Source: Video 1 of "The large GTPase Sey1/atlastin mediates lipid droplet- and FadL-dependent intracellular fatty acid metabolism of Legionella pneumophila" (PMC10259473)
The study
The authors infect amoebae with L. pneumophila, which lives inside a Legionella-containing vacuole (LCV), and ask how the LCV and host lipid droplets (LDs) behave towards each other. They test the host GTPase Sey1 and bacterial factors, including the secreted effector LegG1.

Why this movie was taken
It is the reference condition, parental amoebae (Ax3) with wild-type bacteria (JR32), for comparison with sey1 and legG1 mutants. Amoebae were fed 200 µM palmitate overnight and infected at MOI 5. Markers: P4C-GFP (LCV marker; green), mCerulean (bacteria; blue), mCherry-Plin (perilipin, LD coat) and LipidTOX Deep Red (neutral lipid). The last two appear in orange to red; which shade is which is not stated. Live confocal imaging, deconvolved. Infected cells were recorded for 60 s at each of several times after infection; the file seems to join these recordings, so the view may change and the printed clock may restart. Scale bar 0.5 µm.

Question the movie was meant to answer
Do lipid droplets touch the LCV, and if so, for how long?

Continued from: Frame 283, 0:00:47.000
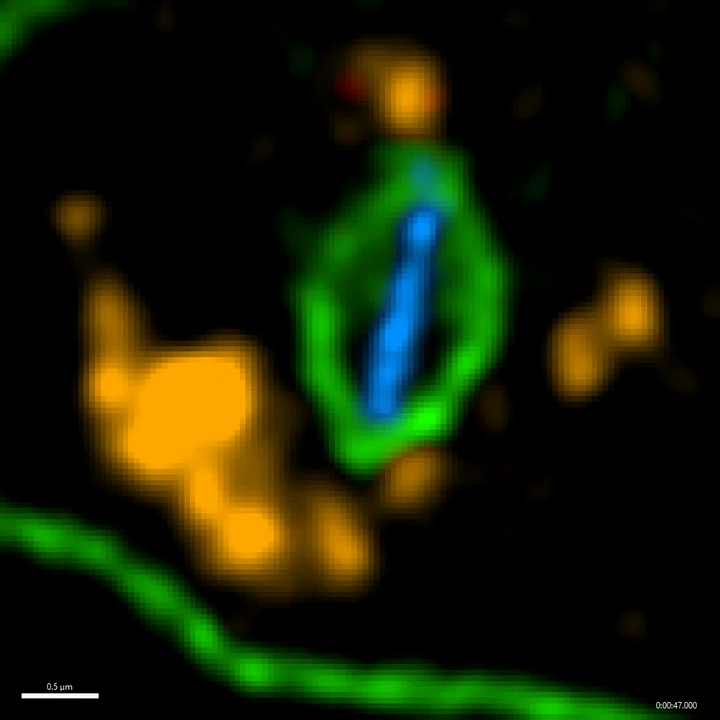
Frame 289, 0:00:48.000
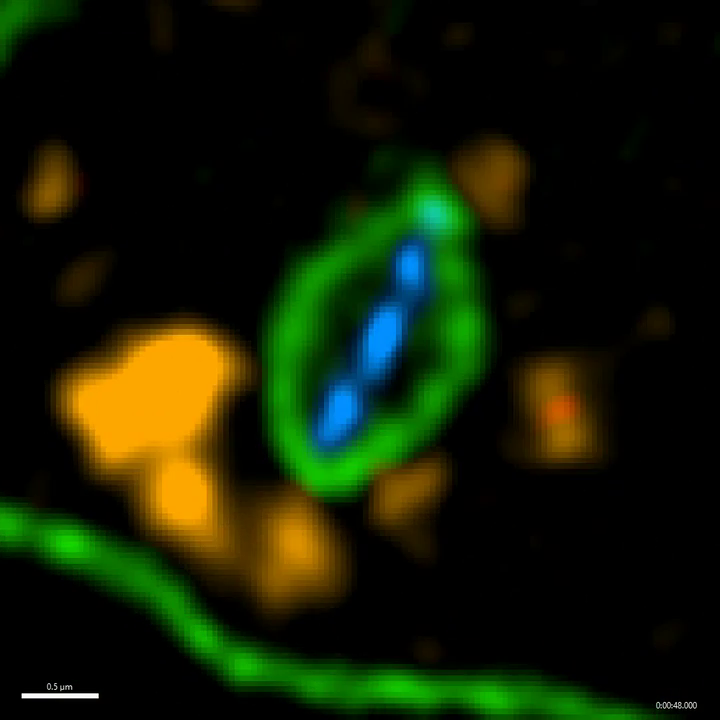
The LCV keeps its cell-edge droplet and gains a second at the same pole, partly by moving into the droplet field. Its body shifts about 0.3 µm toward the cluster and tilts roughly 12°, yet the dim droplet still abuts the P4C boundary, now slightly round from the pole. It stays nearly in place as the membrane turns past it, so it may slide along the surface or be held by crowding rather than follow a fixed tether. The brighter neighbour moves a similar distance with the pole and now meets it, while the cluster's gap to the flank narrows from about 0.3 to 0.2 µm.

At the opposite pole, contact persists but probably with a different partner: a faint ring remains near the earlier droplet's position, consistent with defocus, while a dim droplet abuts the pole's other side. A rapid move of about 0.8 µm by the same droplet is less likely. The second-marker spot on the far-flank droplet lies about 0.6 µm from the LCV, again away from contact.

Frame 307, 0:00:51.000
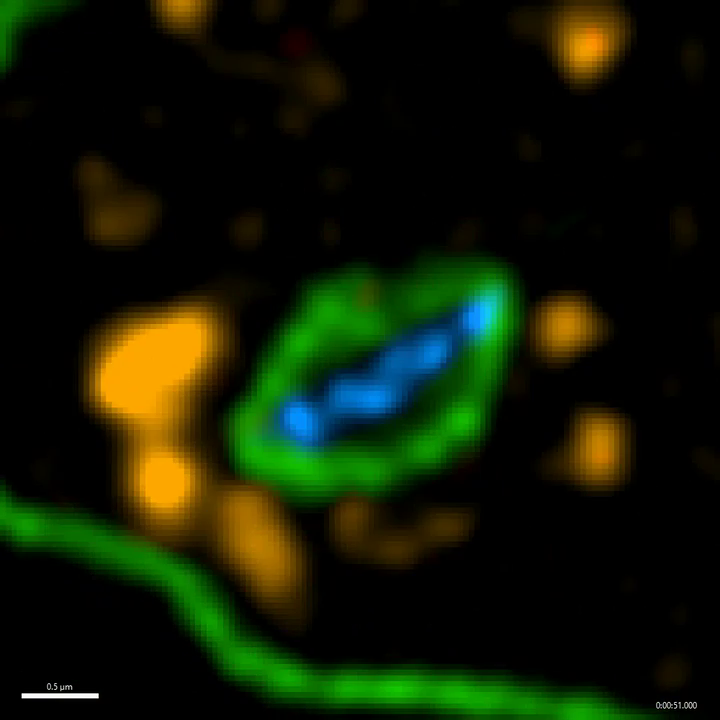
The LCV keeps two droplet contacts around the cell-edge pole while losing the one at the opposite pole. The vacuole drives about 0.5 µm closer to the cell edge by 50 s, then tips, turning about 35° overall since 48 s, mostly in the last second. The droplet slightly round from the pole, first met at 46 s, stays within about 0.15 µm of the same flank region through 49 and 50 s; at 51 s a dim chain with one end still against the membrane lies there. That site has therefore been occupied for about 5 s despite the swing, probably with some sliding, though the change in shape leaves replacement possible. At the pole itself, the brighter neighbour meets the P4C boundary and appears elongated at 51 s. The pole moves roughly 0.7 µm, and this droplet about 0.2–0.5 µm depending on which part of the merged signal is followed, so this contact probably slides, with crowding against the cell edge helping to maintain it.

The cluster makes its own brief contact: a faint arm reaches the flank at 49 s, then a gap of about 0.3 µm opens by 50 s. At the opposite pole, a droplet nearly touches at 49 s and is absent at 50 s; another lies about 0.1 µm away at 51 s.

Faint second-marker signal borders the cell-edge contact at 50 s, so this marker can occur there, but brighter spots elsewhere still argue against a dedicated docking patch.

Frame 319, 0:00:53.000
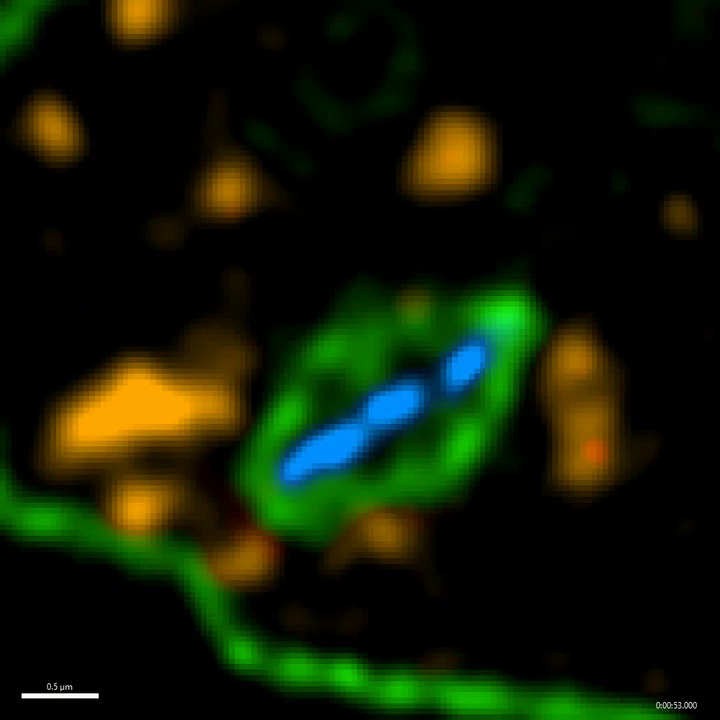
The LCV stops swinging but backs away from the droplet field and then presses into it again. Its orientation hardly changes. At 52 s its body moves about 0.3 µm away from the cell edge, the P4C boundary at its near pole fades, and the polar droplet is left at least 0.2 µm from it, so that contact opens or goes out of focus. By 53 s the vacuole has returned about 0.4 µm toward the edge and a droplet again meets the pole, wedged against the P4C band of the presumed plasma membrane. This is renewed engagement rather than an unbroken hold, and it depends on where the vacuole moves. The droplet on the adjoining flank follows the same pattern: the earlier chain condenses into a brighter droplet, slightly separated at 52 s and against the membrane at 53 s. That droplet hardly moves, so the LCV again makes the contact.

Second-marker signal borders the wedged droplet, including its LCV-facing side, the clearest such case so far. That weakens my view that the marker generally faces away, though a brighter spot near the opposite pole still does.

Two droplets there join into a chain and come within about 0.1 µm of the membrane, while the cluster extends an arm equally close to the flank. Faint P4C outlines appearing farther off are probably host endomembranes.

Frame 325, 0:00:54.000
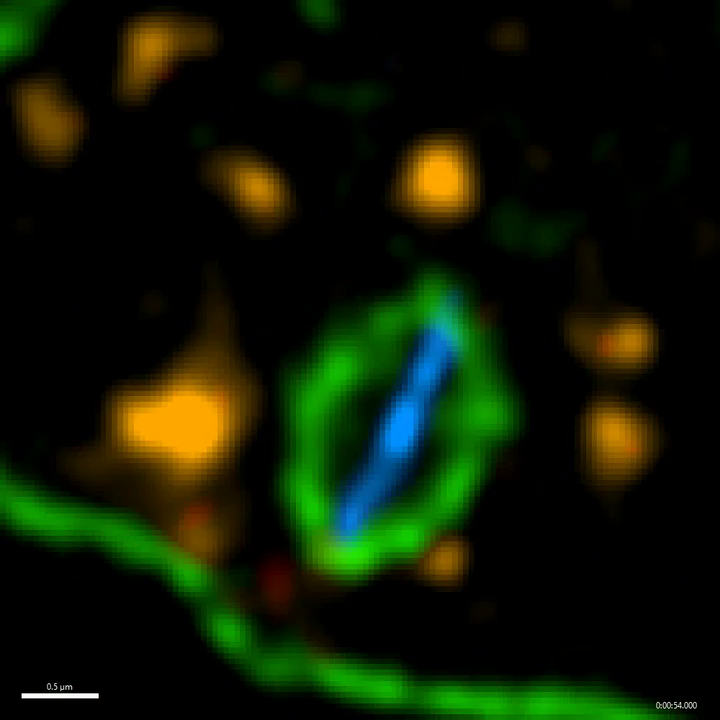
The LCV carries one droplet partner along as it loosens its hold on another. In about a second the vacuole swings roughly 30° and its cell-edge pole shifts about 0.6 µm. The flank droplet beside that pole moves about 0.45 µm in nearly the same direction and still abuts the P4C boundary at almost the same place on the vacuole, to within about 0.15 µm. Following a rotation this closely favours adhesion over crowding, because the droplet has open cytoplasm on its far side, although local flow could carry both.

The wedged droplet fares differently. A dim second-marker spot remains between the LCV and the presumed plasma membrane, with little signal from the other droplet marker, while faint droplet signal overlaps the pole itself. The droplet has probably slipped partly out of focus, so its renewed engagement cannot be followed beyond about a second.

Rotation opens gaps elsewhere: about 0.5 µm to the far-side chain, now two separate droplets, and 0.2–0.3 µm to the cluster. One of the separated droplets has its second-marker spot facing the LCV, the other facing away, so the marker's orientation still does not predict contact.

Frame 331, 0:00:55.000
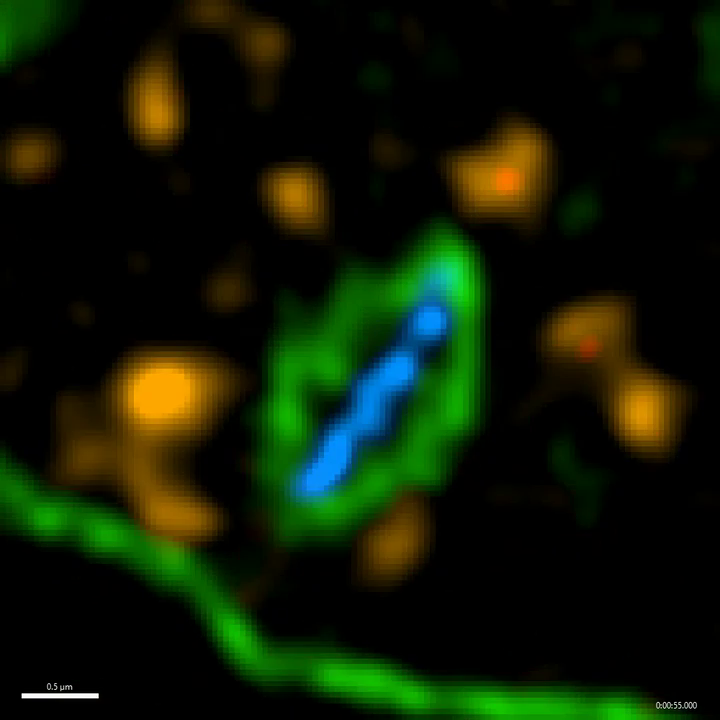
The LCV keeps its flank droplet through a second consecutive move, which continues to favour adhesion without proving it. The vacuole shifts about 0.3 µm and turns back roughly 10°, while the presumed plasma membrane stays put. The droplet moves about 0.35 µm, following the turning membrane to within about 0.2 µm, and remains within 0.1–0.2 µm of the P4C boundary, giving roughly 2 s of engagement since 53 s. Shared flow is still a real alternative: the main cluster, which is not attached, shifts about 0.2 µm in almost the same direction as the vacuole. Droplets beyond the opposite pole appear to move sideways or partly backward instead, so any flow would have to be local.

The wedged droplet is no longer distinct; only a faint strand spans the gap of about 0.6 µm to the cell edge, consistent with release or loss of focus. At the opposite pole, the LCV's move helps bring a droplet from about 0.4 to 0.2 µm away. Its second-marker spot lies well back from the membrane.

The P4C outline is narrower and uneven on the cluster-facing flank, perhaps from membrane folding or an apposed compartment, though out-of-plane tilt could produce this too.

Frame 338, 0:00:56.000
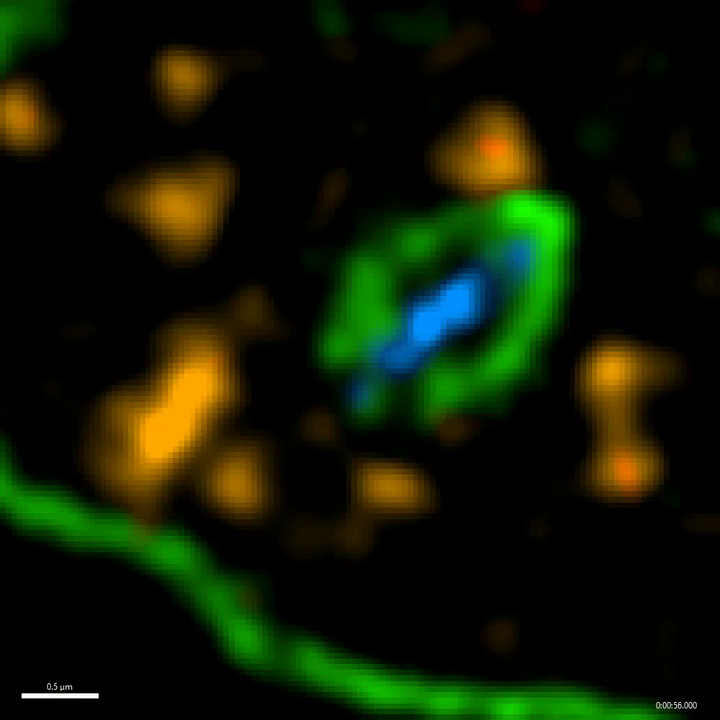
The LCV swaps contacts again, partly losing its flank droplet as it drives into one at the opposite pole. The vacuole travels about 0.7 µm away from the presumed plasma membrane and turns roughly 15–20°. The brighter droplet behind it moves only about 0.3 µm the same way, leaving a gap of 0.2–0.3 µm, while dim signal still abuts the P4C boundary. If the brighter droplet is the former partner, it was dragged and then slipped off; if the dim one is, it stayed attached but left focus. Adhesion over the whole move is therefore unproven.

At the opposite pole, the droplet moves only about 0.15 µm, so the LCV makes the contact. Its bright second-marker spot remains on the far side, although faint redder signal borders the contact. The main cluster is now 0.5–0.6 µm away.

The P4C ring thins at the cell-edge pole, where mCerulean also dims; tilt out of focus explains this better than rupture.

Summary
The amoeba stores supplied palmitate in mobile lipid droplets, while one *Legionella* rod occupies a compartment whose P4C-positive membrane indicates PtdIns4P-rich LCV identity. From 0 to 21 s, droplets approach within 0.1–0.2 µm of this membrane but none clearly holds on. From 23 s, contact becomes frequent and reversible. Droplet signal abuts one pole until 29 s and has separated by 30 s; the cell-edge pole is engaged again at about 33–38 s. The flank beside that pole then has the longest-lasting association: a droplet lies within about 0.1 µm at 36–38 s, abuts at 39–44 s, is left behind at 45 s when the LCV retreats, is met again and stays within about 0.15 µm at 46–51 s, and is separated at 52 s and engaged at 53–55 s. Its position changes gradually enough from 37 s that one droplet could account for all of this, sliding along the membrane, though exchange is not excluded. At 53–55 s it follows the LCV's turns closely, the best evidence for adhesion, before slipping or defocusing at 56 s. From about 35 s the presumed plasma membrane is nearly still while the LCV moves up to about 1 µm toward and away from it, so these are real vacuole movements; with swings of 30–70° within 1–2 s they both make and break contacts. Cytoskeletal transport, streaming and crowding probably contribute. Neighbouring P4C compartments approach without visible fusion, and no droplet visibly enters or empties into the LCV.

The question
Partly answered. Droplets repeatedly come into apparent contact with the LCV, with no resolvable gap at 23, 37, 39–44, 46–48 and 53–54 s, and at the opposite pole at 56 s. Individual sites stay engaged for roughly 2–7 s at a time, and the favoured flank site is re-engaged within about a second or two of each loss. Movement together at 53–55 s favours adhesion over chance, although an unattached droplet cluster moved partly in parallel at 54–55 s. These are site durations, not proven dwell times: similar droplets can replace one another, focus can hide them, one image per second misses faster exchanges, and contact at 56 s is cut off by the movie's end. Confocal resolution cannot separate membrane contact from a gap of tens of nanometres. Single recordings of the sey1 and legG1 mutants also contain frames with droplets against the LCV, so one vacuole per strain cannot show what Sey1 or LegG1 contributes, or whether lipid transfers.

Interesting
1. LCV motion drives encounters. At 46–47, 53 and 56 s the vacuole does much of the approaching while the droplet hardly moves, so its mobility could set contact frequency. Fairly sure of the motion, less so of its importance. Track LCVs and droplets in 3D, with acute actin or microtubule disruption.

2. The second droplet marker forms discrete patches (0, 31, 56 s) whose orientation does not predict contact. These could be coat domains or uneven core signal. I am confident they recur, but not of their identity, and motion between sequential channel exposures could produce offsets. Identify the channels, acquire them simultaneously and image fixed cells by super-resolution.

3. The mCerulean rod looks beaded, with several bright spots at 29, 37 and 51 s. Storage granules or the nucleoid might exclude the protein; *Legionella* in culture takes up palmitate and uses it to make polyhydroxybutyrate (PMC5717341), so droplet fatty acids might feed such stores. Low confidence: noise and deconvolution can create beads. Compare raw data, stain DNA and polyhydroxybutyrate, and test bacteria with and without palmitate.

